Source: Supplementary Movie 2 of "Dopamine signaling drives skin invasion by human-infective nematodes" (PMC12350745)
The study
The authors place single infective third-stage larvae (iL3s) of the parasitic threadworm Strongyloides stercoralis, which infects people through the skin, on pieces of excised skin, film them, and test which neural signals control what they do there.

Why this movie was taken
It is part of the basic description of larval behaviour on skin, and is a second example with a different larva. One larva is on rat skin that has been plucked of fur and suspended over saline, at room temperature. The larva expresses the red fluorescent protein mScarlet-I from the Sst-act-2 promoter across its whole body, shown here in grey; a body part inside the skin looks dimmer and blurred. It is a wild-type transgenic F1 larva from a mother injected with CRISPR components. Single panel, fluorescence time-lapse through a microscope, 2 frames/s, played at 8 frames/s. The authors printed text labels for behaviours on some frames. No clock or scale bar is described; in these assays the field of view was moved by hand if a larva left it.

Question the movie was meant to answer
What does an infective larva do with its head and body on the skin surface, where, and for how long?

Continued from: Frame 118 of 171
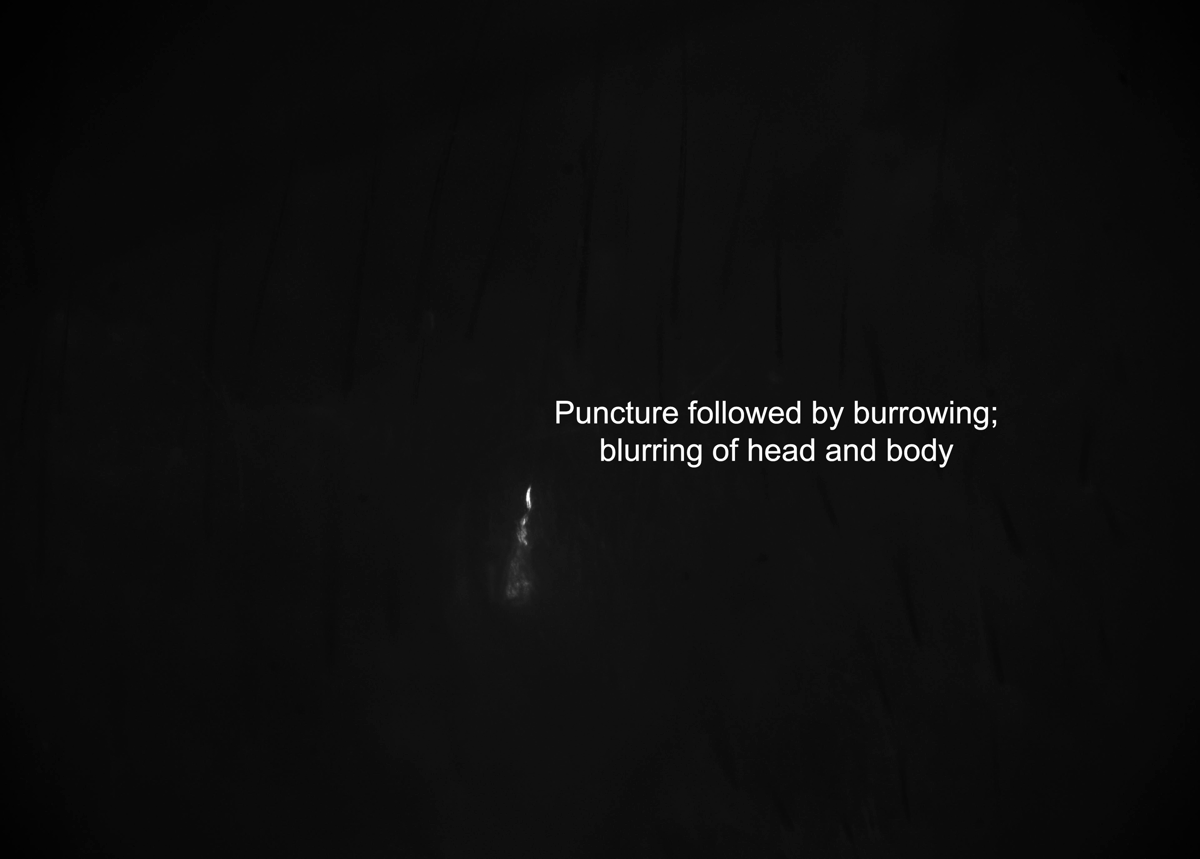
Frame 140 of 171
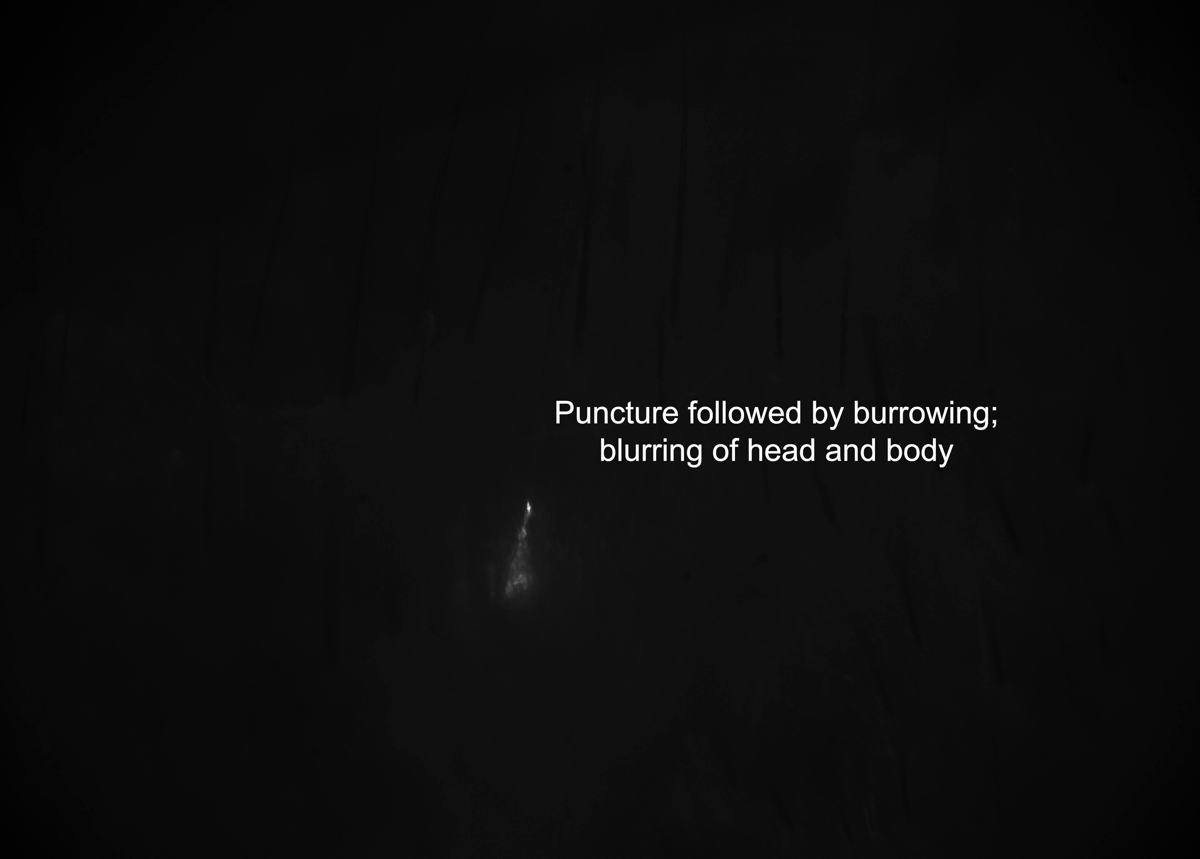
The larva has resumed its advance and is drawing the last of its tail into the skin, slowly but fairly evenly. The stall was therefore a pause rather than the end of penetration. Over these 9 s the tail tip moves toward the presumed entry hole by about a tenth of a body length, and the bright, sharp stretch shrinks by about three-quarters, leaving only a short tip outside. With so little body left on the surface, the pull probably comes from muscle of the buried part working against the surrounding tissue.

The far edge of the haze still gains no ground, so the incoming length is again probably going deeper or into hidden bends. The bright flecks just ahead of the tail, perhaps body lying shallow or seen through gaps in the stratum corneum, dim and merge into the haze, which fits this stretch sinking too. Where the head lies, and in which layer, cannot be resolved. Entry is nearly complete.

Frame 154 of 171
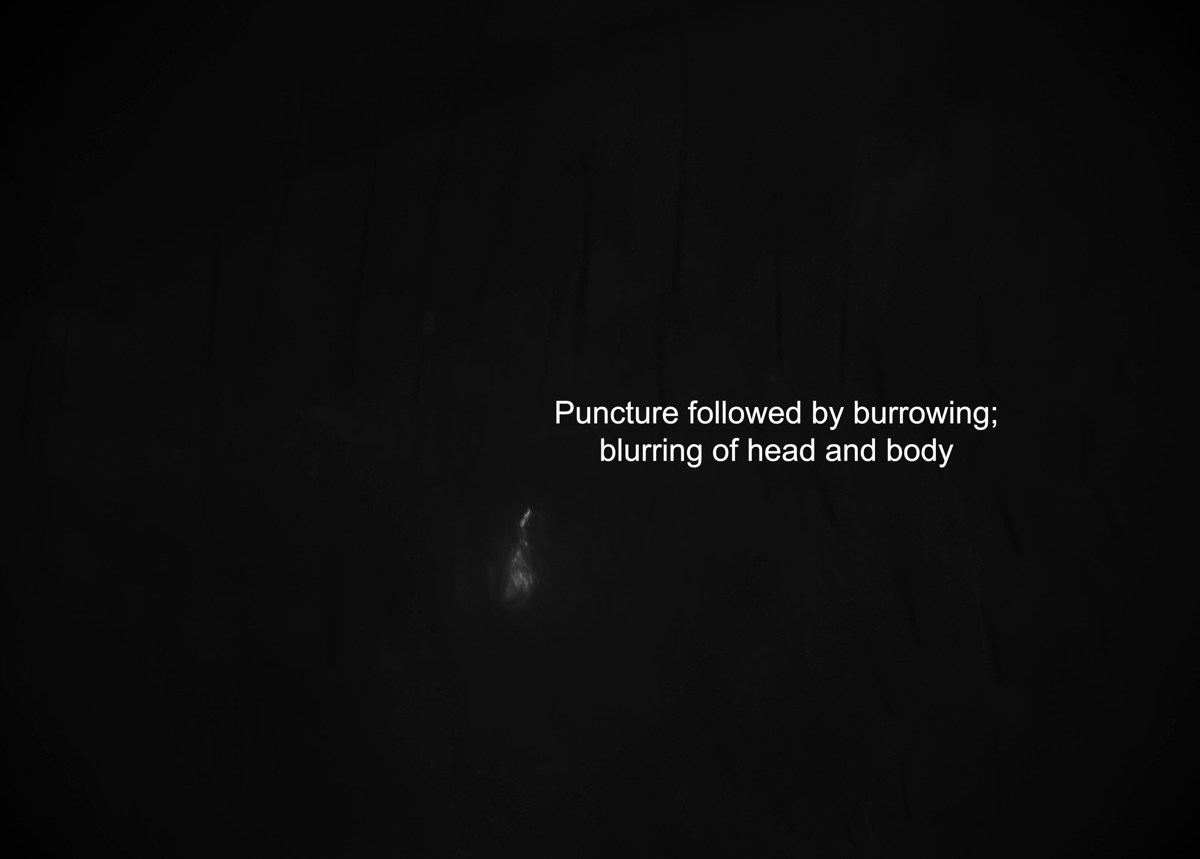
The larva probably draws the last of its tail beneath the surface, which would complete entry about 42 s after the labelled puncture. Within the first 1.5 s the bright, sharp point at the tail loses nearly half its intensity and gives way to a slanting row of dim patches. The rest of the larva does not fade in the same way, so bleaching or a general loss of focus is unlikely. The tail moves only slightly as it dims, so it appears to sink as much as slide forward, perhaps under a thin layer of stratum corneum that still lets patches of signal through. A tip lodged in the entry hole would look similar.

For the remaining 4 s the tail hardly advances, but the streaks within the haze change arrangement, and its far edge shifts little, if at all. The buried body is therefore probably still moving, bending or settling within the tissue rather than tunnelling onward along the skin. The persistent signal suggests that at least part of it remains shallow; depth is not measured.

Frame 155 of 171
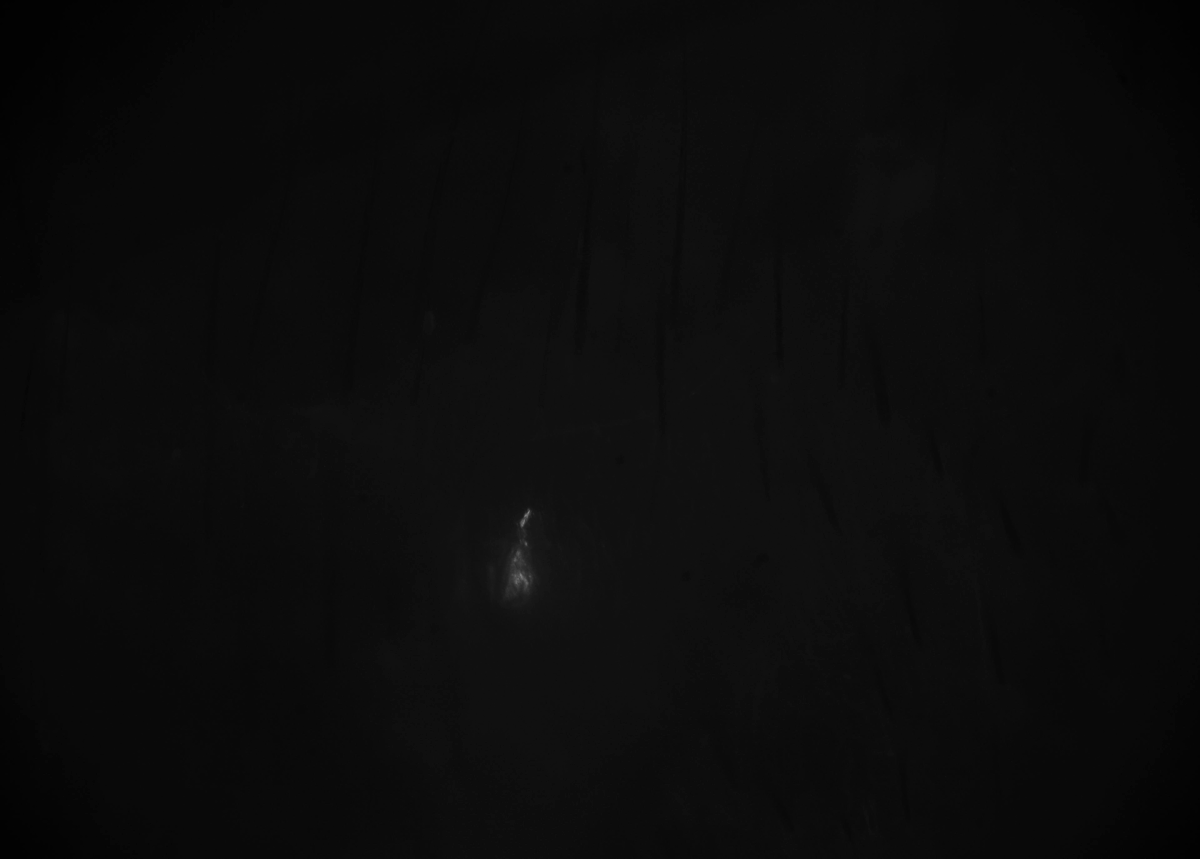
The larva does not visibly advance in this half second: its tail and the haze from its buried body hold their places. The authors' puncture-and-burrowing label, on since frame 50, ends here after about 42 s. The label probably marks the end of scored entry, but nothing in the larva changes abruptly as it disappears.

The tail still shows as a narrow, fairly bright streak, so my earlier reading that entry was complete should be held more loosely: the tip may lie just under a thin layer of stratum corneum or remain lodged in the entry hole. Even with the dim signal raised, no fainter stretch of body appears beyond the compact glow. That favours the buried length being folded or running steeply down rather than tunnelling far along the skin, although a deep part could be too scattered to detect. One still interval cannot tell rest from straining against resistance.

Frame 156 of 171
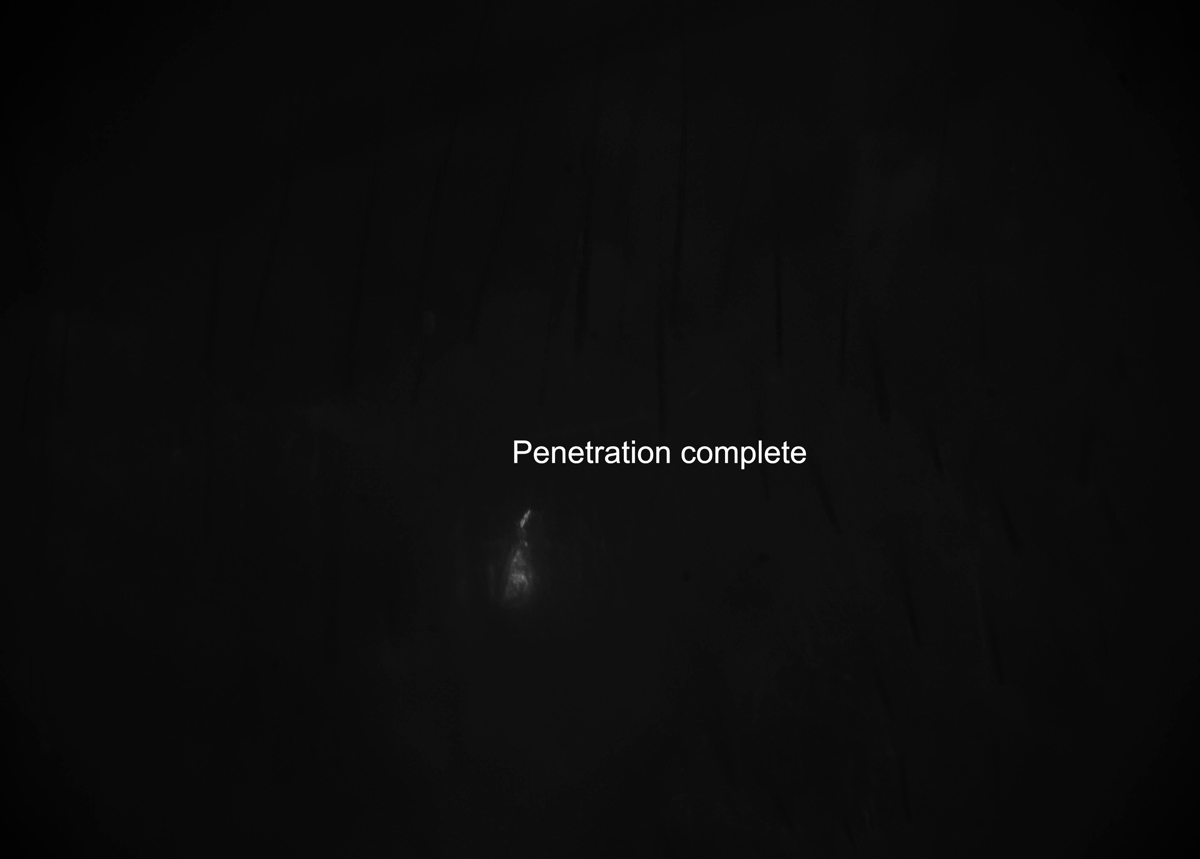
The larva is now scored by the authors as fully inside the skin: "Penetration complete" appears about 42.5 s after the puncture label began, following 19.5 s on the surface. The larva itself makes no visible advance in this half second. Its tail streak and the haze of its buried body hold their places, and small differences in texture within the haze are too slight to count as movement.

The label favours the tail lying under a thin layer of stratum corneum over a tip still lodged in the entry hole, although the streak remains bright enough that the frames alone cannot settle this. In a related study using this assay, completion means that the whole body has disappeared below the surface (PMC12495621). It probably means the same here, not that the larva has crossed the skin, since the persistent mScarlet-I signal suggests part of it is still shallow. In a living host, larvae go on to migrate through deeper tissues; nothing here shows that step.

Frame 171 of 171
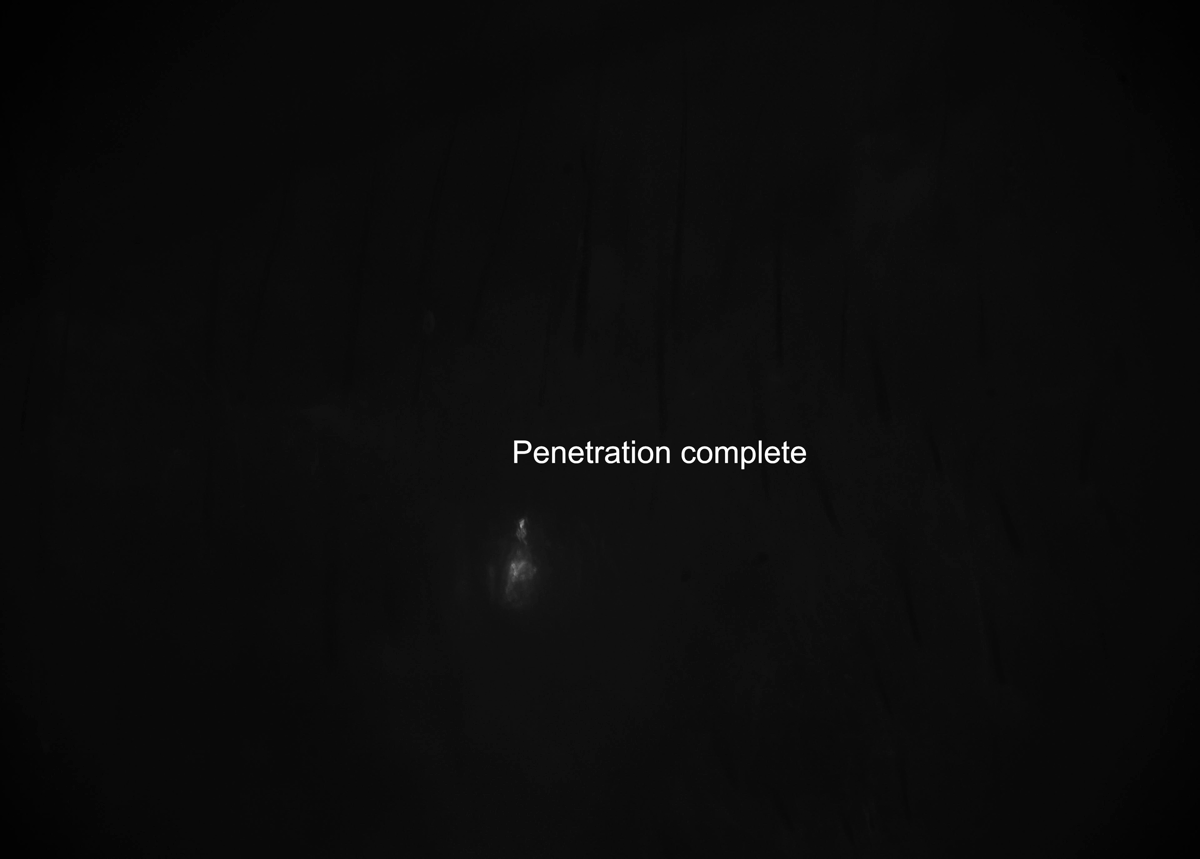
The larva keeps moving after its entry is scored complete, drawing its tail a little farther in and rearranging its buried body. For about 2.5 s the tail streak barely changes. Over the next 1.5 s it shortens from a slanting line to a small spot and its tip shifts slightly toward the haze, then it stays nearly put. A tip that is still being pulled inward fits either a tail sliding under thin stratum corneum or the last of it leaving the entry hole.

Meanwhile the streaks in the haze gather into a brighter, broader patch closer to the tail, a small bright area appears at one side, and the far part dims without advancing. The total glow of the haze stays almost constant, so this looks more like body being redistributed than sinking out of reach. The buried muscles are therefore probably bending or coiling the body in place, or turning it sideways, rather than driving it onward along the skin. The signal that remains means some of the body is still shallow.

This larva made two labelled pushes, one long and one very brief, crawled and turned, then spent about twice as long entering as it had on the surface. It managed this without blood flow or body heat.

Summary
The larva uses body-wall muscle against its stiff, pressurised cuticle to crawl, press on skin and burrow. Released proteases may help, but nothing here reports them. It first pushed its head against one spot for about 7 s, easing back once, without visible entry. At 10.5 s it made a second, half-second push close by. It then crawled off, covering roughly a body length, and turned back over itself by 17.5–19 s. From 19.5 s, where the puncture label starts, its head held almost still for about 3 s while the rear kept feeding forward. At about 22.5–25 s the front surged ahead; the head stayed a bright patch until about 28 s and then blurred, as expected if the tissue had yielded. The larva slid in through an apparently single entry point until about 42 s, stalled for 5 s, then slowly drew in the rest. The authors score entry complete at 62 s. Until 68 s the buried body kept rearranging. Its bends on the surface, and later the surrounding tissue, probably gave it grip. Persistent mScarlet-I signal suggests that some of it stayed shallow.

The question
This movie answers the question clearly for one larva's sequence and timing, but only partly for location. The larva made two labelled pushes (about 7 s, frames 3–20; about 0.5 s, frame 28), crawled and turned (to frame 49), then punctured about half a body length from its first push and burrowed there for about 42.5 s (frames 50–156). The surface phase lasted about 19.5 s. Progressive blurring from head toward tail (frames 73–154) supports entry. The exact puncture moment and depth remain uncertain, and a bright tail spot persists even at frame 171, so completion rests partly on the authors' label. One larva cannot show typical durations, site preference or how often pushes fail.

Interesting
1. The head held for about 3 s, then moved about a tenth of a body length within 1 s. This could mean that the stratum corneum fails suddenly under sustained load, though release of the tail from its loop could also explain it. Confidence is moderate. Filming on gels of graded stiffness or tape-stripped skin, with and without protease inhibitors, would test it.

2. After about 38.5 s the far edge of the haze stopped advancing while the tail kept entering. The larva may fold inside the tissue or turn downward, perhaps at a tougher layer. I am fairly confident of the pattern, but not of its cause. Two-photon or optical coherence imaging, or timed fixation and sectioning, would show depth and posture.

3. The larva entered about two-thirds of a body length from the end of the nearest dark streak, probably a hair or follicle, so direct contact with one may not be required. A faint row of specks runs from that streak toward the site, however, and could mark a skin ridge or fissure that gave it purchase. Confidence is low. Mapping many entry sites against skin relief and follicles would test it.

